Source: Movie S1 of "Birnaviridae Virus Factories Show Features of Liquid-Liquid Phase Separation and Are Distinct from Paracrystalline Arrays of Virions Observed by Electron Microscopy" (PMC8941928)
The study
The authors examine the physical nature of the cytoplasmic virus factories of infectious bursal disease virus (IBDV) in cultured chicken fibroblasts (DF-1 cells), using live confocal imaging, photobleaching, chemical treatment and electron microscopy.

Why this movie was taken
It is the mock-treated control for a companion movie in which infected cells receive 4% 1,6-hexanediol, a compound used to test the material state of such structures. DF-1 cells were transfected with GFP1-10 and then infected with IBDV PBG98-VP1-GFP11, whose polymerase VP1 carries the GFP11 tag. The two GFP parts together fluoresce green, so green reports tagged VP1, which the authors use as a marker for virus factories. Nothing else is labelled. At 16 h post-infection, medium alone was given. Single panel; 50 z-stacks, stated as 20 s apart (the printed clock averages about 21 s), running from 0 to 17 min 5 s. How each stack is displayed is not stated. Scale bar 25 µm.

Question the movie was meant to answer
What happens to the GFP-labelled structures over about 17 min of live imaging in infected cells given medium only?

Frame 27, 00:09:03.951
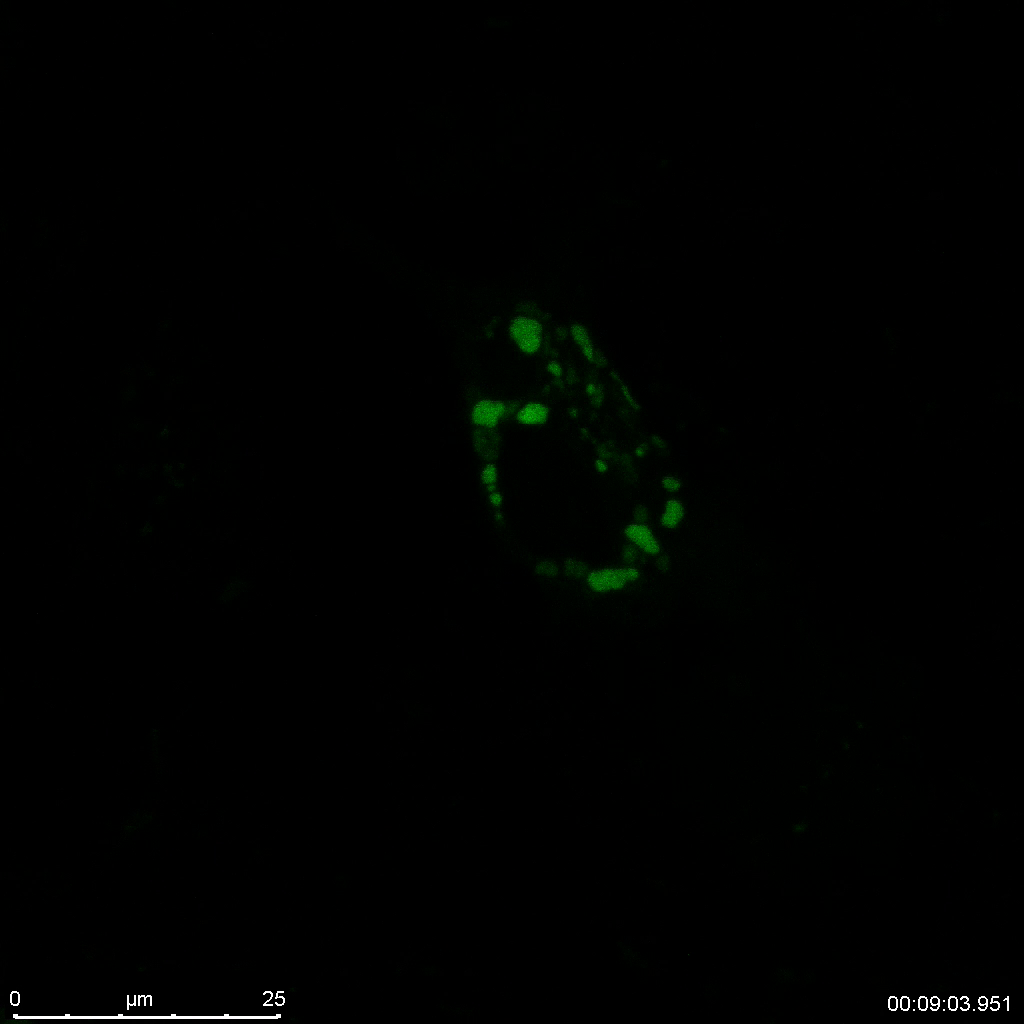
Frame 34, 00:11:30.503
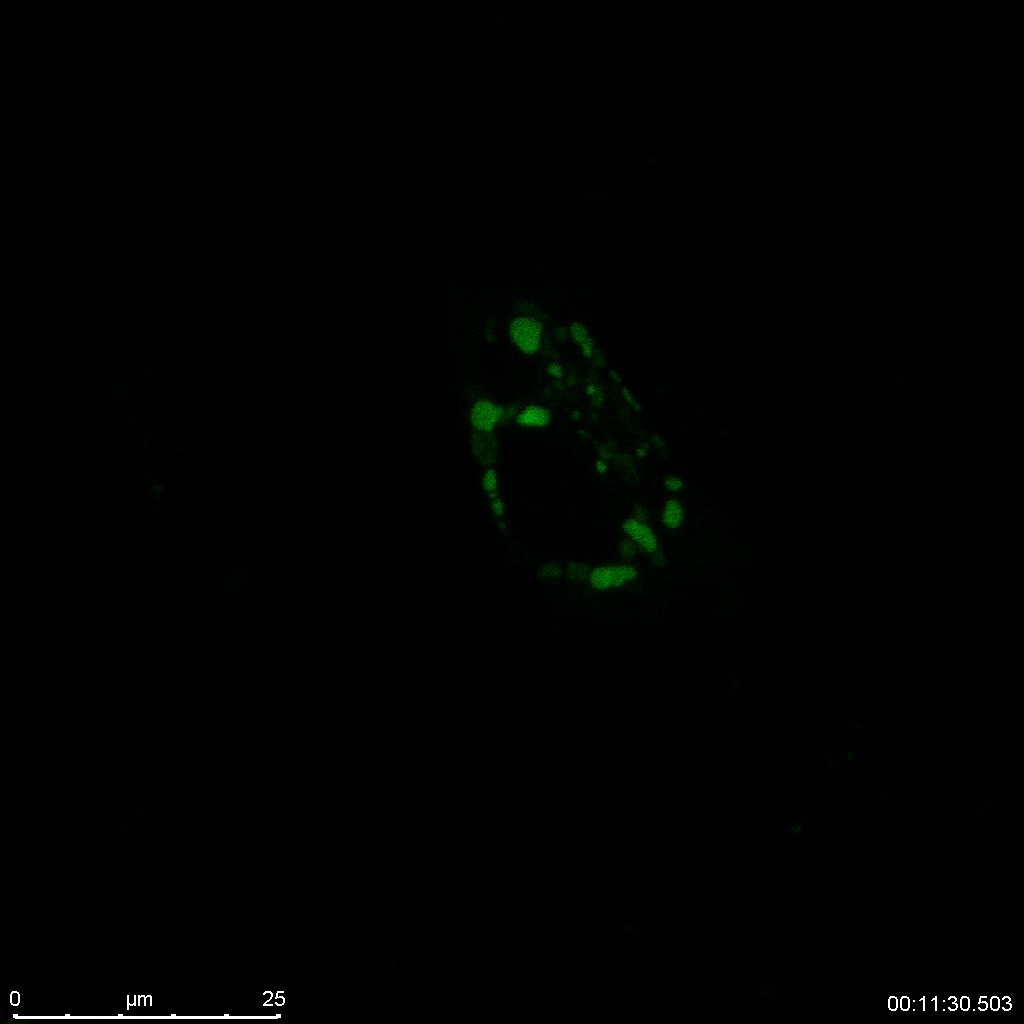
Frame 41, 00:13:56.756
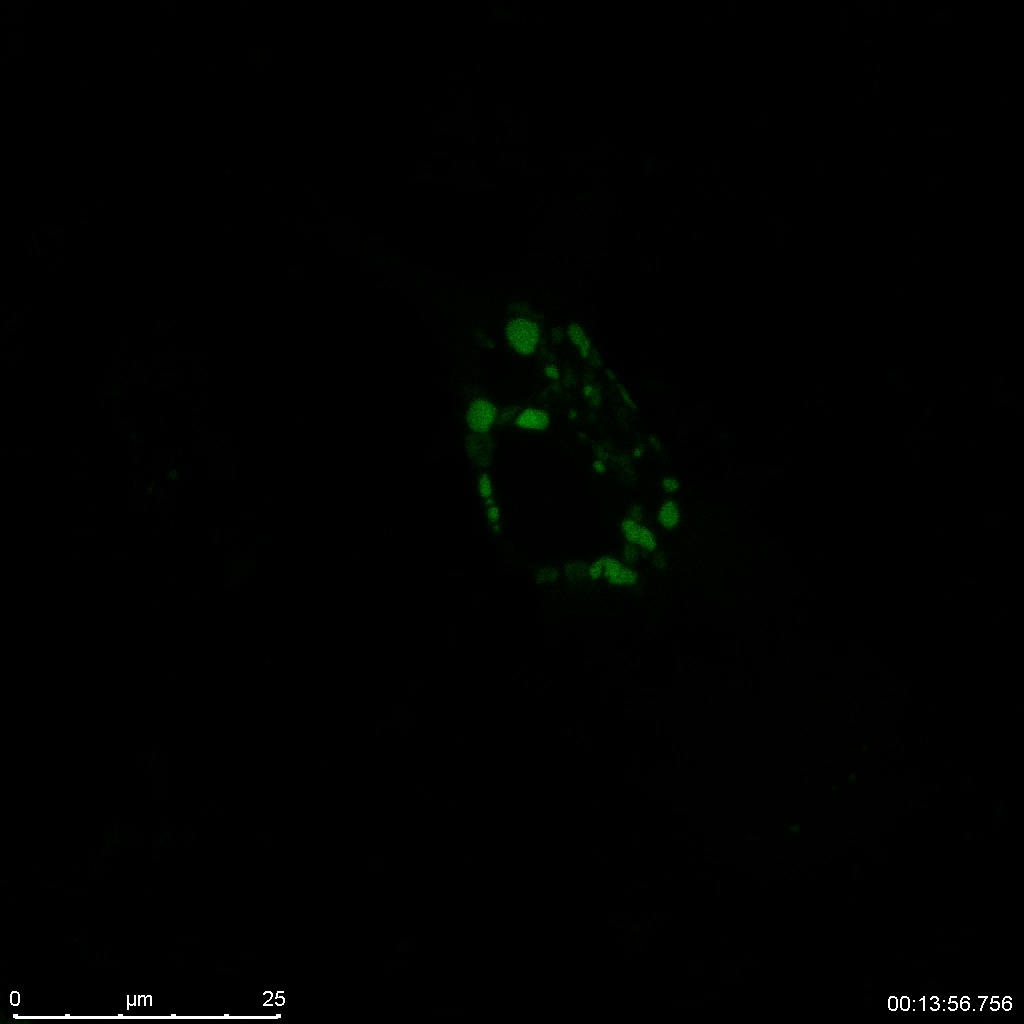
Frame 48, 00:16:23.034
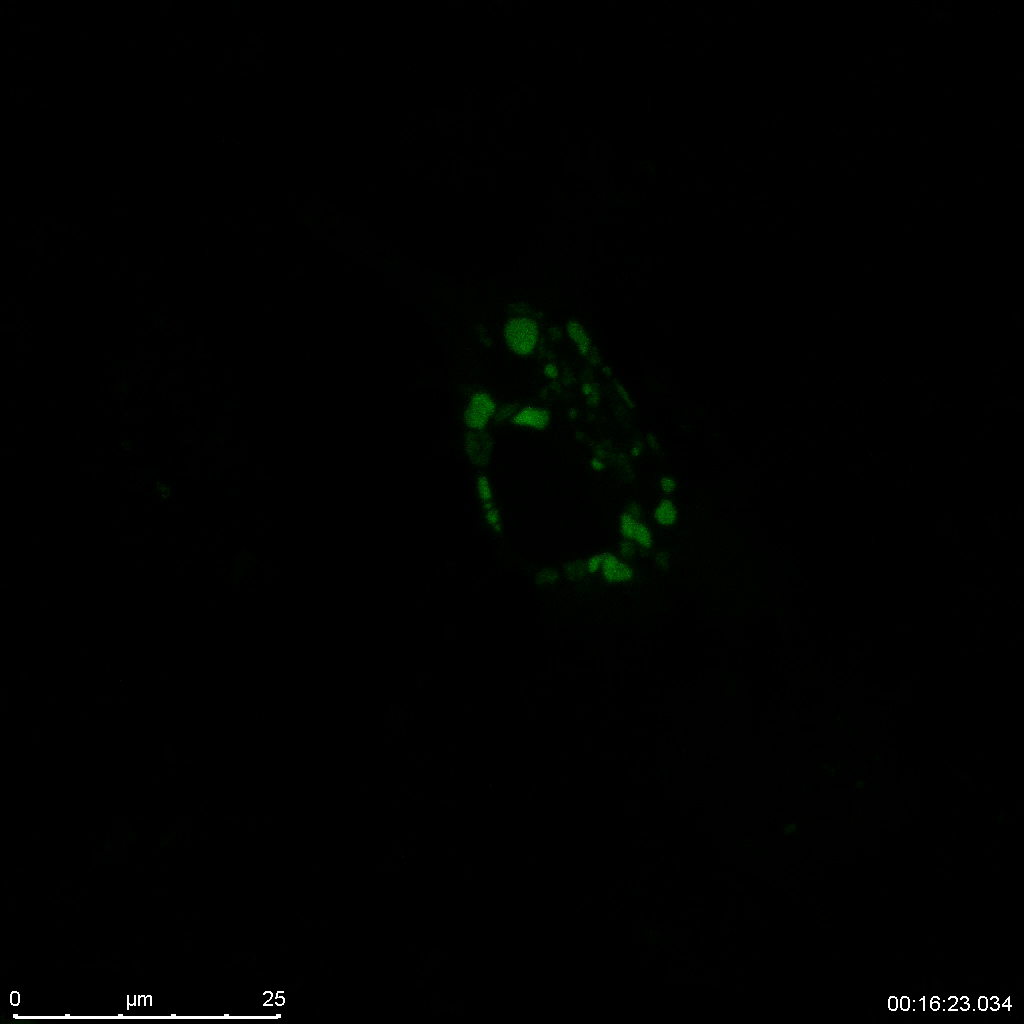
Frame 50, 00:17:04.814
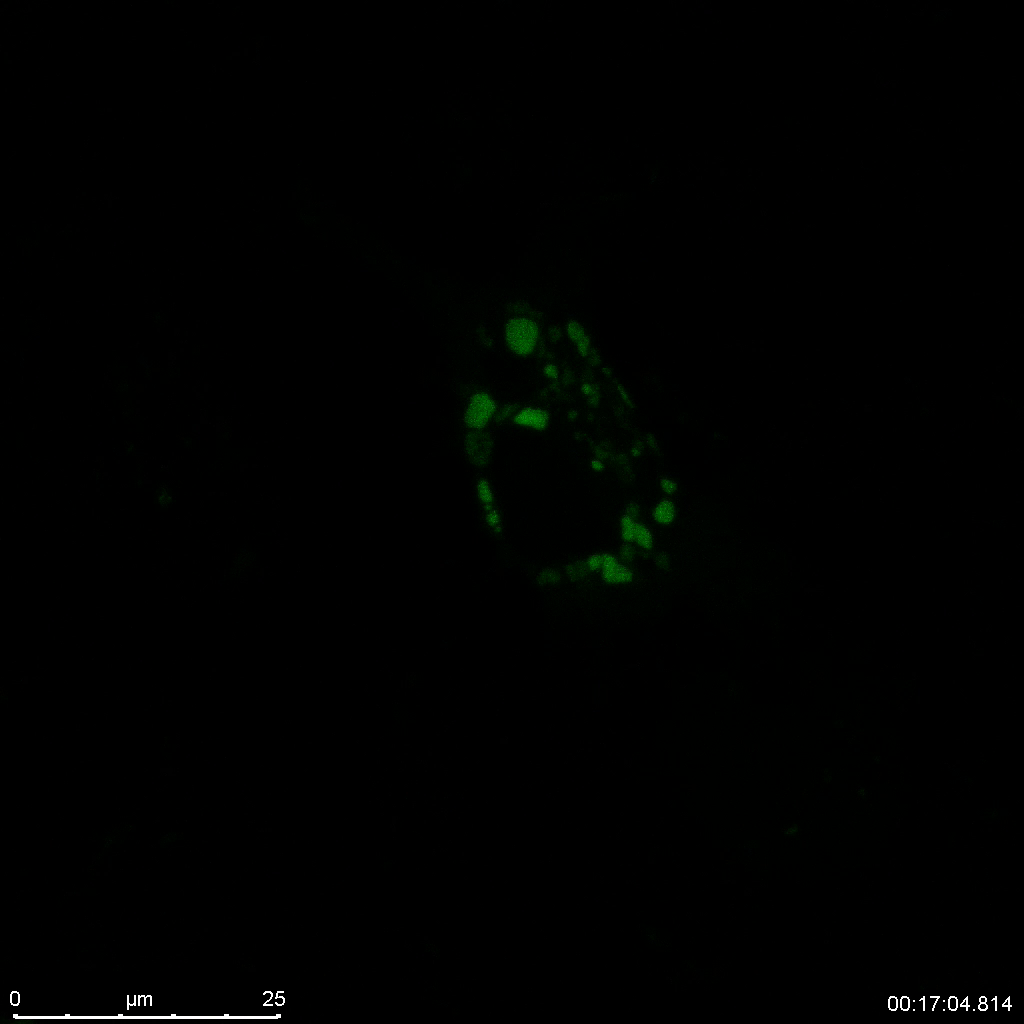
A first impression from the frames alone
A large factory straightens, buckles into a notched arch, nearly pinches, then partly heals. Seen in frames: between frames 34 and 36 the factory loses its step and lies straight. A notch then opens on its outer side (frames 38-41), narrows to a cleft around frames 43-45, and is shallower by frame 50, with the body still joined. Established knowledge: surface tension alone does not carve a notch into a fluid body and tends to fill one in. Inference: an unlabelled structure or compression along the body indented a soft factory, and the bridge then thickened again as the material relaxed. An aborted pinch followed over minutes gives a natural test of viscosity against elasticity that needs no added force. Tilt of an already lobed body could mimic part of it.

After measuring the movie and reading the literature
Virus factory cleft opens, then partly closes
In one infected chicken cell, one of seven virus factories followed developed a deep cleft from one side over about three minutes, and the cleft then partly closed over the next two, but the movie cannot show whether the two parts ever fully separated or what cut in.

What cannot be tested comes first. There are no z-stacks and no membrane or cytoskeleton label, and the event is one factory of seven tracked, in one cell. Tilt, the cutting agent and continuity of the neck all stay open.

Birnavirus factories behave as liquid condensates: a bleached spot regains most of its light within 146 s, and hexanediol dissolves them. A free drop should round up, not acquire a cleft. In the mock-treated movie one factory does acquire one.

For 35 frames the factory below the VP1-free oval has no notch deeper than 3.6 px. It straightens, bows toward the oval, and a cleft opens on its outer side, reaching 11.7 px (about 1.1 um) at frame 45 and 7.6 px at frame 50. The six other tracked factories never exceed 4.1 px. The bridge between the lobes falls from 0.97 of lobe brightness to 0.51-0.57 and returns to 0.75, well outside noise of 0.02-0.03. The image change is real.

Factory light holds within about 3% of three reference factories, although these drift by up to about 5% singly, and edge width shows no clear change. In-plane rotation or stretching does not map the early shape onto the late one. These results favour local rearrangement over refocus. Compression along the body fails, because the flanking neighbours keep their spacing.

One check went against the first reader and my own first draft. A complete cut of about 0.3 um, blurred as in this movie, gives the same half-bright bridge. So 'nearly pinches' may have been a full split followed by renewed contact. Steady lobe shares after frame 40 fit that too.

The paper says only that mock factories stayed visible, and its stills end at frame 36, just before the cleft deepens. Its Fig 7, from other cells at 18 h, shows two factories across a narrow slit with a small round body at the edge of one. That makes an organelle in a cleft plausible, and a pair of abutting factories equally so.

Reversible deformation at barriers is known for rabies factories; fusion, transient fusion and a fission are known for these factories. What is left as new is one partly closing cleft in a birnavirus factory. Recovery over five frames, with the force unknown, does not separate viscosity from elasticity, so the proposed natural test is not available here. The hexanediol movie shows no such cycle by eye. Stacks with tubulin, actin and membrane labels would decide it.

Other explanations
1. Two abutting bodies, or a completed split, that part by about 0.3 um and re-contact: about 22%. For: a blurred full cut gives the measured bridge; Fig 7 shows two closely apposed factories with a narrow slit; transient fusions and one fission reported for these factories; steady lobe shares. Against: no seam in f1-34 (0.97, SD 0.03).
2. Tilt or refocus of an already lobed body: about 20%. For: display mode not stated; lobe separation steady at 1.9-2.0 um in f40-50; body moves about 9 px toward the oval. Against: light steady, edge width not clearly changed, area nearly constant. Not excluded.
3. Buckling by compression along the body: about 5%. For: arched shape. Against: neighbour spacing steady.
4. Noise, bleaching, compression or segmentation: about 3%. Against: resampling and painted-cut control, six other factories at or below 4.1 px.

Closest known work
Nearest: PMC5498545 (opened at passages), rabies Negri bodies are fluid, are crossed by vesicle-like bubbles, 'can reversibly deform when encountering a physical barrier', and lose roundness at membranes. Left as new: a one-sided outer cleft with partial closure in a birnavirus factory, n = 1.
PMC7307154 (opened at passages): same tagged virus and cells; fusion, transient fusion, a fission, tubulin and actin at the edges. At 16-18 hpi no fission was noted, at 4 min per frame. Differs: no partial cleft in the passages retrieved. If here the body fully split and re-fused, little beyond this is new.
PMC6456594 (opened): influenza inclusions deform, fuse, divide and re-round; nocodazole greatly reduces fusion and fission. Different virus.
PMC10191439 (opened): stress granules have non-spherical base shape and bending rigidity. Not viral.
PMC12893007 (opened): IBDV VP3 puncta shape and fusion. PMC10218678 (opened): review noting fission, fusion and cytoskeleton.

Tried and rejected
First crop missed the factory. A check returned nothing, rerun as a check. Compression rejected. In-plane rotation or stretch rejected as sole cause. The blur simulation overturned my earlier statement that the body stayed joined. Reference factories drift individually by up to about 5%, so light conservation is good to a few percent only. Lobe split failed at f39, and the 'bottom edge' measure follows the factory top, not the oval's edge; neither is used. dimL1 spacing is contaminated by the main factory. S2 tracking unreliable. No relaxation time fitted: five recovery frames, unknown force.

